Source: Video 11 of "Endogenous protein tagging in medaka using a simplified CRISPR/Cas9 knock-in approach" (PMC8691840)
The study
The authors use CRISPR/Cas9 to insert fluorescent protein sequences into medaka (Oryzias latipes) genes, so that proteins are tagged at their own loci, and film the tagged proteins in living embryos.

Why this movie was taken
It is part of testing the mScarlet-pcna knock-in line as a possible cell cycle reporter. Pcna is a nuclear protein needed for DNA replication; earlier work in other cells found that its level and its distribution in the nucleus vary with cell cycle phase. The embryo is at stage 39–40, anaesthetised and mounted in agarose, and imaged by laser-scanning confocal microscopy. There is one panel, in greyscale: brighter means more mScarlet-Pcna. The yellow circle marks the tracked skin epithelial cell nucleus, in which intensity was measured. The clock at top left reads hours:minutes, from 00:00 to 18:30; the text at top right is the authors' label for cell cycle phase. Scale bar 5 µm.

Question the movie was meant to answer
How do the level and distribution of mScarlet-Pcna in this one nucleus behave over time, and what does the cell do?

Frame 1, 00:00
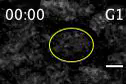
The tracked cell belongs to the skin epithelium of a late-stage medaka embryo, a tissue that needs cell division to grow and replace its cells. Its Pcna carries mScarlet at the endogenous locus, so the signal should follow the amount and position of the native protein. Pcna is the ring-shaped clamp that encircles DNA and holds polymerases and other replication factors on the template. In other cells, its gene is switched on by E2F as a cell commits to division; Pcna then spreads through the nucleus in G1, gathers into foci at replication sites in S phase, becomes diffuse again in G2, and disperses into the cytoplasm when the nuclear envelope breaks down at mitosis. The movie tests whether one skin cell shows such a sequence here.

At the start the nucleus holds little mScarlet-Pcna: its weak, slightly mottled signal stands clear of the dark gap around it, but is only about as strong as much of the surrounding tissue and little more than half that of the bright patch just above. No distinct replication foci stand out, which fits the authors' G1 label, although faint signal alone could not separate G1 from a resting G0 state. The mottling is probably mostly noise at this low level. Brighter neighbours may contain more Pcna, but autofluorescence or a different depth could also explain them.

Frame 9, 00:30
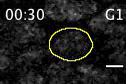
The cell stays in the low-Pcna state over this half hour: its nucleus remains about as faint as before, with no sustained rise in mScarlet-Pcna and no distinct replication foci. The grainy pattern inside it rearranges from one ten-minute time point to the next, and no bright grain holds its place. In other vertebrate cells, replication foci often last tens of minutes, so this supports the earlier reading that the mottling is mostly noise rather than Pcna loaded on DNA.

The steady low level fits the G1 label, and probably means that any E2F-driven synthesis has not yet outpaced Pcna turnover enough to be seen here. Thirty minutes is short compared with the hours that G1 often lasts, so the lack of change still cannot separate a cell progressing slowly through G1 from one resting in G0.

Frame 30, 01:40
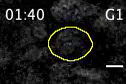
The cell remains in its low-Pcna state for another 70 minutes, and its nucleus neither enlarges nor divides. Its nuclear mScarlet-Pcna does not rise; beneath the flicker it slips by roughly 15%. The surrounding tissue dims by a similar fraction over the same interval, so bleaching or a change of depth explains this at least as well as loss of Pcna from this one cell. A slightly brighter grain near the nuclear centre at 01:40 has no stable counterpart earlier, so it is not good evidence of a replication focus. The cell shows no sign of building up Pcna for S phase.

The neighbour just above keeps a brighter signal throughout, first as a broad patch nearly 15 µm across that only later begins to look like a single rounded nucleus. That persistence makes a real difference between the cells more likely, perhaps because the neighbour holds more Pcna, although depth or autofluorescence could still contribute. The tracked cell's faintness therefore probably reflects its own low Pcna content. This fits the authors' G1 label, but a long quiet period is equally expected of a cell resting in G0; only a later rise in Pcna would show that it is heading toward replication.

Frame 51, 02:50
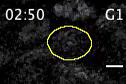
The tracked cell holds its low-Pcna state through another 70 minutes, so for nearly three hours it has neither built up Pcna nor shown signs of replication or division. Its nuclear mScarlet-Pcna stays weak and barely changes. The faint curved streaks near the nuclear centre at 02:50 are absent at 02:30 and no stronger than earlier flicker, so they are not convincing replication foci.

The neighbour just above is still about twice as bright and has narrowed to a rounded profile some 12 µm wide. From 02:20 a dark spot forms near its middle and is clearest at 02:50, which makes the nucleus look lobed. The spot could be a Pcna-poor nucleolus coming into the optical section, but it has only just appeared. The neighbour's brightness does not rule out bleaching, because the tissue around both cells has kept dimming slowly; it does show that the tracked cell is dim for its own reasons as well.

Low Pcna probably means that E2F targets remain largely repressed by Rb-family proteins, as in early G1 cells elsewhere. The same repression operates in G0, so the G1 label still fits without being proven.

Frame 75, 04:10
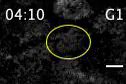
The tracked cell stays in its low-Pcna state, now for more than four hours. Its nuclear mScarlet-Pcna wavers by a few percent and is weak again at 04:10, where it looks a little more evenly spread. None of this exceeds the usual flicker, and no focus persists, so there is no evidence of Pcna accumulating or loading onto replicating DNA. The smoother ellipse at 04:10 is a redrawn marker, not a nucleus changing shape.

The neighbour just above looks rounded from 03:10 onward, with a dark spot inside it at every time point from 02:50 to 04:10. The spot keeps its place, about 3 µm in from the nuclear edge facing the tracked cell, and carries less than half of the signal around it. A structure that stays put for over an hour is not noise; it is probably a nucleolus, which Pcna would leave largely empty outside S phase. It also identifies the bright neighbour as a nucleus rather than an autofluorescent patch.

A G1 of many hours would be unremarkable in a differentiating tissue, where cells probably wait for enough growth-factor signalling to drive cyclin D–Cdk4/6 activity and relieve Rb repression. The tracked cell shows no sign yet of having passed that point.

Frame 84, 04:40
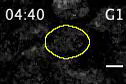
The tracked cell remains in its low-Pcna state through 04:40, with no net build-up of mScarlet-Pcna and no sign of replication or division. Its faint signal looks patchier at 04:30, with a darker gap between two weak areas, but is evenly grainy again ten minutes later. Pcna loaded at replication sites would be expected to form brighter, longer-lasting spots, so this is better explained by noise around a small, diffuse pool.

The neighbour just above stays brighter, and the dark spot inside it keeps its place, although it is shallower at 04:30 and 04:40 than at 04:10. A nucleolus would be expected to persist like this in an interphase nucleus, and a slight focus shift would be enough to fill it in partly. The G1 label still fits the tracked cell, with G0 not excluded.

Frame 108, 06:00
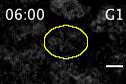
The tracked cell has now spent six hours in the low-Pcna state, without building up mScarlet-Pcna, forming replication foci or dividing. Its nuclear signal has instead fallen by about a third since the start. The tissue around it has dimmed by the same fraction, so this is probably mostly bleaching or a change of depth rather than this cell discarding its Pcna. The nucleus is weak and even at 05:40 and patchy at 06:00, with a somewhat brighter area on one side that has no matching counterpart at 05:40, so it is not evidence that Pcna is loading onto DNA.

The neighbour just above remains about twice as bright and has narrowed to a round profile about 10 µm wide. The dark spot inside it is recognisable at most time points, fading at 05:50 and returning in the same place at 06:00, which strengthens the nucleolus reading.

In cultured human cells, tagged endogenous Pcna declines over two days of serum starvation (PMC5464964), so a pool this small probably reflects low synthesis sustained since before the movie began. This suits a long G1 or G0; a rise from here would be the first sign of E2F activation.

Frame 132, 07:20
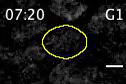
The tracked cell keeps its low-Pcna state past seven hours, with no net rise in mScarlet-Pcna, no lasting foci and no division. The brighter side of the nucleus at 06:00 gives way to a single grain at 06:10 that is gone by 06:20, so neither was Pcna gathering at replication sites. From then on the faint signal is spread across the nucleus, and the short streaks near its edge at 07:20 are no stronger than earlier flicker. A small, mostly unbound pool of Pcna is the likeliest state, as expected before S phase or in G0.

The neighbour just above shows its dark interior at nearly every time point, most deeply at 06:30 and 06:40, and only briefly filled at 07:10. It stays in the same part of the nucleus, as a nucleolus would, and its depth shows that the movie can resolve a Pcna-poor region about 1–2 µm across in a nucleus bright enough to frame it. The tracked nucleus has no comparable hole that lasts, but its signal may be too weak to outline one.

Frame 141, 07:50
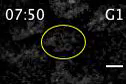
The tracked cell stays in its low-Pcna state as it nears eight hours, with no lasting gain in nuclear mScarlet-Pcna and no division. One grain stands out on one side of the nucleus at 07:40, but it is absent at 07:30 and has no clear counterpart at 07:50, when a faint ring-like pattern appears elsewhere. One isolated, short-lived grain in so dim a nucleus is probably noise. Missing foci alone would not exclude early S phase: in the authors' companion movie of a dividing skin cell, a nucleus labelled S stays nearly smooth for about twelve hours before strong speckles form. That nucleus is, however, several times brighter than the tissue around it from the outset, whereas this one is scarcely brighter than its surroundings. The cell has therefore most likely not begun replicating its DNA.

The neighbour just above keeps its dark interior at 07:30 and 07:40, and it is shallower at 07:50. G1 still fits the tracked cell, with G0 not excluded.

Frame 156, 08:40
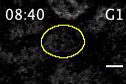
The tracked cell remains in its low-Pcna state past eight and a half hours, with no net build-up of mScarlet-Pcna and no division. Its nuclear signal is a little clearer and patchier at 08:10 and 08:20, but it is weak and finely grained again by 08:40. E2F-driven synthesis should instead give a rise that holds, because Pcna is long-lived in other cells and would not be expected to vanish within twenty minutes. The ring-like pattern of 07:50 is already gone at 08:00, so it was not a lasting replication structure.

The neighbour just above shows its darker interior at every time point from 08:00 to 08:40, most plainly at 08:40, when its brighter signal forms a rim on the side facing the tracked cell. This adds to the case for a Pcna-poor nucleolus. Its rim has also grown somewhat brighter than at 07:50 while the tracked nucleus has not, which could mean more Pcna or simply a different level of that nucleus in the optical section. The tracked cell still fits G1, with G0 not excluded.

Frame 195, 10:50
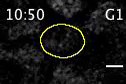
The tracked cell is still in its low-Pcna state after nearly eleven hours, with no sustained gain in mScarlet-Pcna, no lasting replication foci and no division. Its nuclear signal is slightly clearer at 09:00, weaker from 09:20 and patchy at 10:30. Throughout the interval it is stronger in the half away from the scale bar, which suggests a nucleus lying off-centre in its marker or partly leaving the optical section. The few rounded grains at 10:50 have no clear counterparts twenty minutes earlier. Similar grains appear at the same moment in the neighbour above and in the patch beside it, so they are more likely texture shared across that image than Pcna clustering at replication sites in several cells at once.

For the same reason, the spotted look of the brighter neighbour at 10:50 is not good evidence that it is in S phase. That neighbour is nevertheless about a third brighter than at 07:20, and its dark interior, present at most time points to 10:20, is filled from 10:30. It may be gaining Pcna, or the optical section may now miss the nucleolus.

Synthesis of Pcna probably remains too low to enlarge the tracked cell's small pool, as expected if Rb-family repression of E2F targets persists. In cultured human cells, Pcna rises gradually through G1 (PMC11311332), and its sustained loss marks quiescence (PMC5464964). The longer this flat low state lasts, the more plausible G0 becomes, although cycles in this tissue may be slow.

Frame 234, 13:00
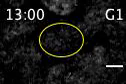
The tracked cell remains in its low-Pcna state at thirteen hours, without accumulating mScarlet-Pcna, forming lasting foci or dividing. The rounded grains of 10:50 are gone by 11:10, which supports reading them as image texture rather than replication sites. The faint signal is still stronger in the half of the nucleus away from the scale bar, at every time point. It stays diffuse there, so a tilted or off-centre nucleus is likelier than Pcna loading onto DNA.

The neighbour just above keeps its much brighter signal and is now evenly filled, with its former dark interior hardly visible. It has risen by roughly 40% since about 07:00, while the tracked nucleus and most of the tissue have not. This shows that a real gain in fluorescence could be seen in this field, and the tracked cell has none of comparable size. It does not exclude slow bleaching, because the tracked nucleus is down by about 40% since the start, in step with its surroundings. Whether the neighbour is accumulating Pcna or is being sectioned at a brighter level cannot be told from one plane. In the tracked cell, Pcna synthesis probably remains low, as in a long G1 or in G0.

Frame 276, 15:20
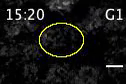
The tracked cell is still in its low-Pcna state after more than fifteen hours, with no sustained gain in mScarlet-Pcna, no lasting replication foci and no division. Its signal is patchy at 14:50, and a small grain lies near one edge at 15:20, but neither has a clear counterpart at the time point before. The bias toward the half away from the scale bar weakens between 13:10 and 14:10 and then returns. By 15:20 the signal has also begun to withdraw from the nuclear margin opposite the bright neighbour, losing about a third there but little overall, so the nucleus is probably shifting or tilting within its fixed marker while its small Pcna pool stays diffuse.

The neighbour just above remains brighter, but from 14:50 less of its nucleus is seen and its near edge lies about 1 µm farther from the tracked cell. Slow movement within the epithelium or a focus change could explain this, so it does not show that the neighbour is losing Pcna. A bright speck inside it at 13:20 is gone by 13:40, too brief to count as a replication focus.

The tracked cell is probably still below the threshold for E2F activation, in a long G1 or in G0.

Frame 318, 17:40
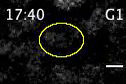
The tracked cell remains in its low-Pcna state at 17:40, with no sustained rise in mScarlet-Pcna and no division. From 16:00 its faint signal is stronger in the half away from the scale bar at every time point, where weak grains also appear at 15:40 and 17:10. The margin opposite the bright neighbour keeps emptying, so the visible nucleus is now flatter than before and lies off-centre in its marker. A nucleus moving or tilting out of the optical section would produce this, whereas replication foci would be bright points holding their places, and no grain does so. Pcna therefore probably remains scarce and mostly unbound.

The neighbour just above stays bright while its visible edge shifts about 2 µm sideways and another micrometre away, so slow movement within the epithelium is likelier than loss of its Pcna. A patch beside the tracked cell brightens nearly threefold at 17:10 only, too briefly to be Pcna synthesis and probably a focus change or passing material.

A long G1 still fits, as does G0: the cell has shown no step toward S phase.

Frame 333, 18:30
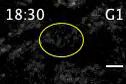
The tracked cell ends the movie with a small, mostly diffuse pool of Pcna and no sign of replication or division in 18.5 hours. Its nuclear mScarlet-Pcna is only about half as bright as at the start, but the surrounding tissue has dimmed by the same fraction, so bleaching or a change of depth probably accounts for most of the fall. True loss of Pcna cannot be separated from these. The short grains at 18:30 have no clear counterparts ten minutes earlier, so they are not convincing replication foci. The signal still fills mainly the part of the circle nearer the bright neighbour and leaves a wide dark margin opposite, as expected if the nucleus now sits off-centre in the marker or partly out of the plane.

That neighbour stays brighter, although only its edge remains in view. The tracked cell probably keeps Pcna synthesis low through continued repression of E2F targets. This fits the authors' G1 label, but neither mitotic exit nor S-phase entry was seen. Because Pcna rises through G1 and is lost in quiescence in cultured human cells (PMC11311332, PMC5464964), so long a spell without a rise leans toward G0 without proving it.

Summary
Pcna clamps replication factors onto DNA. In other cells, E2F activation raises its level before S phase, Pcna forms foci at replication sites, and it disperses at mitosis. The tracked skin cell showed none of these steps in 18.5 hours. Its nuclear mScarlet-Pcna was weak and diffuse at 00:00 and never rose. It fell slowly, by about a third at 06:00 and half at 18:30, in step with the surrounding tissue, so bleaching or a change of depth probably explains most of the fall. Short-lived grains (such as 07:40, 10:50 and 18:30) recurred in place no more often than chance. The cell neither divided nor enlarged its nucleus; it shifted by roughly 3 µm, mostly before 10:00, as did the patch beside it, and late on its signal sat off-centre in the marker. The neighbour just above stayed brighter, held a dark, nucleolus-like spot from about 02:20 to 10:20, and brightened by some 40% between 07:00 and 13:00 before most of it left view. The tracked cell probably kept Pcna synthesis low, with Rb-family proteins repressing E2F targets, but this movie does not report on that control.

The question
The level of mScarlet-Pcna in this nucleus stays low and declines with its surroundings, its distribution stays diffuse as far as such weak signal can show, and the cell remains in interphase: 00:00, 04:10, 07:20, 13:00 and 18:30 show no sustained rise, lasting foci or division. The authors' companion movie of a dividing skin cell supplies the comparison. Its nucleus is several times brighter than its surroundings while labelled S, holds its level although the tissue around it dims, and forms late speckles of which about half are still in place 30 minutes later. Late S phase would have been seen here. Early S is excluded by the low level rather than by missing foci, because the companion nucleus is also nearly smooth then. The movie only partly tests the reporter: without mitotic exit before it or S-phase entry after it, the G1 label is consistent but not proven, and a small loss or gain of Pcna could hide within the shared dimming.

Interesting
1. The bright neighbour may be gaining Pcna. Its signal rises by some 40% between 07:00 and 13:00 while the tracked cell and most of the tissue do not rise. It could be approaching S phase, but its dark spot fills in at the same time, so a change of optical section is an equal rival. Confidence is moderate for the change, low for its cause. Image stacks with a nuclear marker and EdU labelling would test it.

2. The tracked cell may be resting rather than slowly progressing. In cultured human cells, Pcna rises through G1 (PMC11311332), falls in quiescence, and is only mildly affected by one form of G1 arrest (PMC5464964). A flat or falling low level for 18.5 hours therefore leans toward G0, with low to moderate confidence, because dimming is shared and the companion cell's S phase alone lasts over 15 hours. A Cdk2 activity sensor, phospho-Rb staining or longer tracking could separate the two.

3. The neighbour's dark interior is probably a nucleolus: it keeps its place for about eight hours, which noise would not. Confidence is fairly high that it is a real structure and moderate for its identity; a nucleolar marker would settle it. Its visible edge also moves about 2 µm farther from the tracked cell, mostly after 14:30, which could be slow epithelial rearrangement or a focus change; a membrane marker would test that.

